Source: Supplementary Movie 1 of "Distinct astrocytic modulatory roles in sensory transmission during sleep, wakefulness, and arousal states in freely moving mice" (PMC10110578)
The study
The authors image astrocytes in the barrel cortex of head-fixed mice that can run on a wheel in a dark room, using two-photon microscopy through a cranial window. They record brain state and neuronal responses, and ask how astrocyte calcium relates to sensory transmission during sleep, wakefulness and arousal.

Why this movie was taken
It is an example of imaging during whisker stimulation, listed in the supplement as the sleeping state. Astrocytes express the calcium sensor GCaMP6f (green, brighter when calcium rises), delivered by a virus with the astrocyte-specific GfaABC1D promoter. Whiskers are stimulated at 60 s. The supplement gives 3.7 s per series; if each frame is one series, stimulation falls near frame 17. There is one panel, with no printed clock or scale bar. The yellow circle is not explained; it is probably a measured region. The last frame is black except for the circle. The main text cites the two movies differently from the supplement, so the brain state is not fully certain.

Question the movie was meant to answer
Does astrocyte calcium change around whisker stimulation in this state, and if so when, where and by how much?

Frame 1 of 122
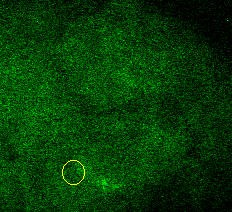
Astrocytes in the barrel cortex tile the tissue, each filling its own territory with very fine processes that wrap synapses and send endfeet onto blood vessels. Whisker input reaches this cortex through the thalamus, where glutamate drives neurons. From other work, astrocytes raise calcium mainly when Gq-coupled receptors release it from internal stores through IP3 receptors, and noradrenaline from the locus coeruleus is a particularly strong trigger, acting on α1 receptors across many cells at once. In sleep the locus coeruleus fires less, so astrocytes are expected to be quieter and perhaps harder for a sensory stimulus to recruit. The experiment tests this by stimulating the whiskers about a minute in and reading calcium from GCaMP6f.

At this moment, well before the stimulus, most astrocytes appear to sit near resting calcium: GCaMP6f gives a faint, diffuse haze, as expected from unresolved fine processes, and few cell bodies stand out. One small patch beside the circled region is brighter, which could be a local calcium event or simply stronger sensor expression; the circled region itself is dim. Darker areas probably reflect vessels, weak expression or uneven depth. One frame cannot confirm sleep, but it sets the baseline.

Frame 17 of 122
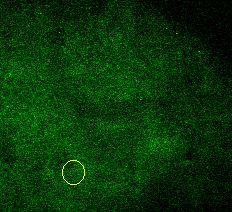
Before the whisker stimulus, the astrocytes are not silent: small regions raise and lower calcium on their own, each on its own schedule, while most of the network stays near rest. The patch beside the circled region loses about half of its GCaMP6f excess by about 18 s and nearly all of it by about 40 s, which favours a decaying calcium event over fixed strong expression. A second, separate patch brightens at about 15-18 s, then fades into a broader, weak glow. A third, inside the rounded tissue across the dark curved band (probably a vessel), rises from about 18 s, stays roughly 45% above its baseline near 40-50 s and is only just declining at 60 s.

The three overlap in time but lie far apart, with no visible wave joining them, so they are probably independent local events, perhaps IP3-driven store release later cleared by calcium pumps. The tissue drifts slowly sideways, but too slowly to produce rises this quick. A shared noradrenaline surge should recruit many cells together, and none is seen, which fits low arousal but does not prove sleep. The circled region stays near baseline. Stimulation falls at about this frame, too early to judge a response.

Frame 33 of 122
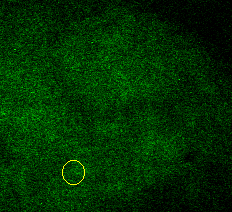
In the first minute after the expected whisker stimulus, the astrocytes show no shared calcium rise; they produce brief local events in a few places. The earliest is small: tissue adjoining the glow left from before stimulation brightens by roughly 30% at about 11-15 s and is back near baseline by about 22 s. The tissue beside the circled region, away from it, begins to rise as that ends; its GCaMP6f doubles by about 22-26 s and is close to baseline by about 41 s. A smaller patch on the circle's other side rises by about half from 37 s, peaks near 44 s and is largely gone by frame 33.

In other work, an aversive foot shock made cortical astrocyte calcium peak about 7 s later, and the response needed noradrenaline (PMC6981284). In barrel cortex, astrocyte calcium events are fewer during sleep and barely correlate with nearby neurons (PMC7338360). These staggered, scattered events look more like the earlier spontaneous ones, probably local IP3-driven release followed by calcium clearance, though a delayed local response cannot be excluded. The circled region changes no more than flicker. This fits weak noradrenaline drive, but the stimulus may also have engaged neurons without recruiting astrocytes here.

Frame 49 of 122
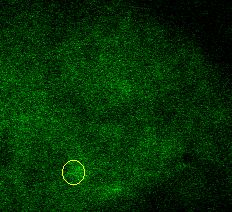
Two neighbouring astrocyte regions now raise calcium one after the other, while the rest of the network stays near rest. The patch next to the circled region is near baseline about 78 s after the expected stimulus. It starts as a small elongated focus at about 81 s and widens as it brightens; its GCaMP6f roughly doubles by about 96-107 s and is clearly weaker by about 118 s. The circled region, quiet until now, rises from about 100 s, some 15 s behind its neighbour, and stays about 40% above its own baseline at 118 s as the patch declines. Slow tissue drift cannot explain so quick a rise.

The two bright areas widen until their faint margins nearly meet at about 104-115 s, but no front is seen crossing the gap. IP3 passing through gap junctions could couple the two; separate store-release events fit equally well. The slow fall probably reflects calcium pumping back into stores or out of the cell.

A rise this late and this local is unlikely to be a direct whisker response, and it lacks the many-cell recruitment expected of a noradrenaline surge.

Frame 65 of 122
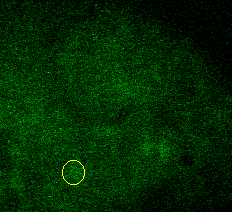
The circled astrocyte region completes a slow calcium event of its own and comes back close to where it began by about two and a half minutes after the expected stimulus. It falls through half of its rise at about 141 s; the faint brightness left in the circle partly reflects brighter tissue drifting into it. The neighbouring patch, first to rise, is also first to recover, lost in the background by about 136 s. The circled rise stayed above half for about 40 s, far outlasting GCaMP6f's own decay of about a second or less, so calcium itself probably stayed high, perhaps through continued IP3-driven release before pumps caught up.

As it ends, a third site raises calcium, in tissue between the circled region and two paired foci farther away: GCaMP6f there climbs by about 40% near 141-152 s and fades by about 178 s. Activity has therefore appeared in the patch, the circled region and this site in turn. That could be slow recruitment of neighbours, but coincidence is possible. The farther of the paired foci then steps up by about 20% near 174 s. Without many-cell recruitment, this remains asynchronous, probably spontaneous signalling rather than a whisker-locked response.

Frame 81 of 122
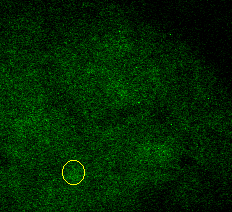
Three separate parts of the astrocyte network raise calcium within about 20 s of each other, more than three minutes after the expected stimulus. The tissue beside the circled region brightens from about 204 s, peaks near 218 s at about 45% above baseline and is back in the background by about 237 s. Its site matches the event seen there about 20-30 s after the stimulus, once tissue drift is allowed for. This event stays above half for only about 20 s, probably a brief store release with prompt pumping.

Two compact spots inside the rounded tissue across the dark band follow: one rises by about 45% from 211 s, the other by about 50% within one or two frames near 226 s, and both are still raised at 237 s. The sharp onset and longer plateau suggest release that continues after it starts.

The paired foci and the circled region hold steady, apart from flicker. Three sites overlapping could be a weak common drive, but they occupy only a small fraction of the tissue and start at different times, so there is still no sign of network-wide, noradrenaline-like recruitment.

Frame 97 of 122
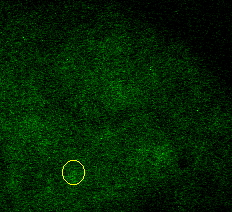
The astrocyte network stays mostly near rest through about five minutes after the expected stimulus, and the two spots in the rounded tissue across the dark band now clear their calcium. One holds its raised GCaMP6f until about 263 s, then drops to baseline within a few frames. The other declines gradually, reaching half of its rise by about 274 s and lingering slightly above baseline at 296 s. Both rises last around 50 s at half height, so release probably continued for tens of seconds, and the different endings suggest that each spot stops release or pumps calcium on its own.

Among the paired foci, the nearer one brightens by about 20% for only a few frames near 263-270 s, while its partner does not follow. The two can therefore change calcium independently, whether they belong to one astrocyte or two. The partner's persistence, with slow relative brightening, makes strong sensor expression or a small focus shift at least as likely as continuous IP3-driven release.

The faint patch between the circled region and the paired foci keeps its place without a distinct event, and the circled region changes no more than flicker. The slight dimming across the field is too uniform to read as calcium clearance. Nothing here suggests a late whisker response or a noradrenaline-like surge.

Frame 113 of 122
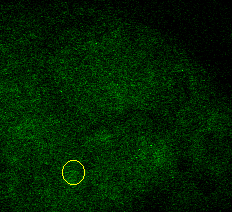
The astrocyte network stays largely near rest almost six minutes after the expected stimulus, with two new local calcium rises far from the circled region. Beyond the paired foci, a compact patch switches on within about two frames near 315 s, with GCaMP6f some 75% or more above baseline. It declines slowly and is still about 50% above baseline at 355 s, so release probably continued after the sharp onset or clearance was slow. A second, weaker site beyond the paired foci rises by about 40% near 329 s, while the first is still raised, and is falling by 355 s. The tissue between the two does not visibly join in, so they may be separate events.

The tissue beside the circled region, active several times already, also brightens weakly near 333-344 s. The faint patch between the circled region and the paired foci stays in the same place without a distinct event, which favours a steadily expressing astrocyte near the noise limit. The circled region and the farther of the paired foci persist with only flicker-sized changes.

Such late, scattered activity shows neither whisker locking nor noradrenaline-like recruitment, consistent with low arousal but not proof of sleep.

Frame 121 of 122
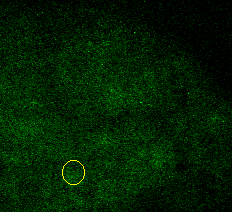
The astrocyte network ends the recording near rest, with calcium still settling at the distant patch beyond the paired foci and only weak changes elsewhere up to about 385 s after the expected stimulus. The distant patch falls to roughly 30% above its earlier baseline by about 374 s and is slightly brighter again in the last two frames, so clearance is slow and a weak renewed release is possible. Tissue beside the circled region stays about 20% above its own resting level, and a small spot next to the circle brightens from about 366 s, but both are close to flicker. The patch between the circled region and the paired foci keeps its place, which favours a steadily expressing astrocyte over repeated store release. The circled region shows no lasting change.

Across the movie, astrocytes signal locally and asynchronously before and after stimulation, at roughly two visible onsets per minute in both periods, with no prompt, shared rise. That is consistent with weak noradrenaline drive in sleep, but does not prove it. Sampling every 3.7 s in dim tissue could miss brief process signals, and a response hidden in spontaneous activity needs traces averaged over trials.

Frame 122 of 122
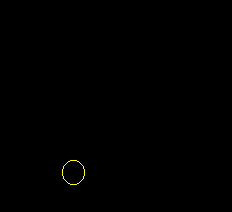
The astrocytes did nothing that can be read here: the last frame holds no GCaMP6f signal anywhere, so the recording has ended and frame 121 is the last evidence of the network's state. Calcium clearance cannot explain the loss, because resting astrocytes still give a faint GCaMP6f glow, and even the background noise vanishes within one frame.

The answer therefore rests on the earlier frames. Astrocytes raised calcium in scattered places before and after the expected stimulus, and the circled region's clearest rise began only about 100 s after it. No prompt rise shared by many cells appeared. This fits whisker input failing to recruit astrocytes strongly when noradrenaline drive is low, as expected in sleep, but the movie measures neither noradrenaline, neuronal activity nor brain state. One trial also cannot separate a small or delayed response from spontaneous store release; that needs repeated trials and a comparison with wakefulness.

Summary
Barrel-cortex astrocytes signal by raising calcium, mostly from internal stores through IP3 receptors, then pumping it away. In other work, noradrenaline drives this in many cells at once, and sleep reduces it (PMC7338360). Here GCaMP6f showed mostly near-rest tissue with scattered local events, roughly two onsets per minute both before and after the expected stimulus at 60 s. A patch beside the circled region was already decaying as recording began, and two other sites rose before stimulation. Afterwards, tissue beside the circled region doubled its signal at about 18-37 s after the stimulus, did so again more broadly at 85-122 s, and rose weakly at 207-229 s. The circled region rose by about 40% from 100 s, staying above half for about 40 s. Other sites followed, including two in the rounded tissue across the dark band (from 211 and 226 s) and two beyond the paired foci (from 315 and 329 s).

The tissue drifts steadily by about four-fifths of the circle's width over the movie. Allowing for this, the circled rise near 100 s is real, but the later brightness inside the fixed circle is partly brighter tissue drifting in. The paired foci are present throughout, favouring steady expression with small events on top.

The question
Astrocytes showed no prompt, shared calcium rise after the expected stimulus: mean signal away from the active patches stayed within about 4% of its slow trend during the first 40 s (frames 17-28). Tissue more than 50% above its usual level never exceeded about 1% of the field in sampled frames. In the paper's waking example, calcium rises across cells from about 60 s, and about 30% of tissue is 50% above baseline a minute later. The only early candidates here are a small rise at 11-15 s (frames 20-21) and a doubling beside the circled region at about 18-37 s (frames 22-27). Both could be delayed local responses, but they resemble the spontaneous activity before and later. The circled region's rise (frame 44) is too late to be a direct response. This fits weak astrocyte recruitment in sleep, but the frames show neither brain state nor neuronal activity, stimulus timing is inferred, the movies show different fields, and one trial cannot exclude small responses. Frame 122 carries no data.

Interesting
Tissue beside the circled region was active repeatedly (frames 1-10, 22-27, 39-53 and 72-79). Two of these events peak at the same site once drift is removed; the first lies about a circle's width away and the third spans the tissue between. It could be a hotspot with more excitable stores or stronger local synaptic input, or simply better sensor expression. I am confident of the repetition, not of its cause. A static red astrocyte marker, with and without IP3R2, would test it.

The patch, the circled region and a third site beyond it rose in turn, at about 85, 100 and 141 s (frames 40, 44 and 55). Slow spread through gap junctions could explain this, but no front was seen and coincidence is possible. Confidence is low. Faster volumetric imaging in normal and connexin-30/43-deficient astrocytes would show whether such sequences exceed chance.

The whole field dims steadily by about 40%. Resting astrocyte calcium might be falling as arousal declines, but bleaching or focus change is more likely, since tissue also drifts steadily. I am sure of the dimming, not its cause. A calcium-insensitive reference or lifetime-based calcium sensor, recorded with EEG and EMG, would separate these.

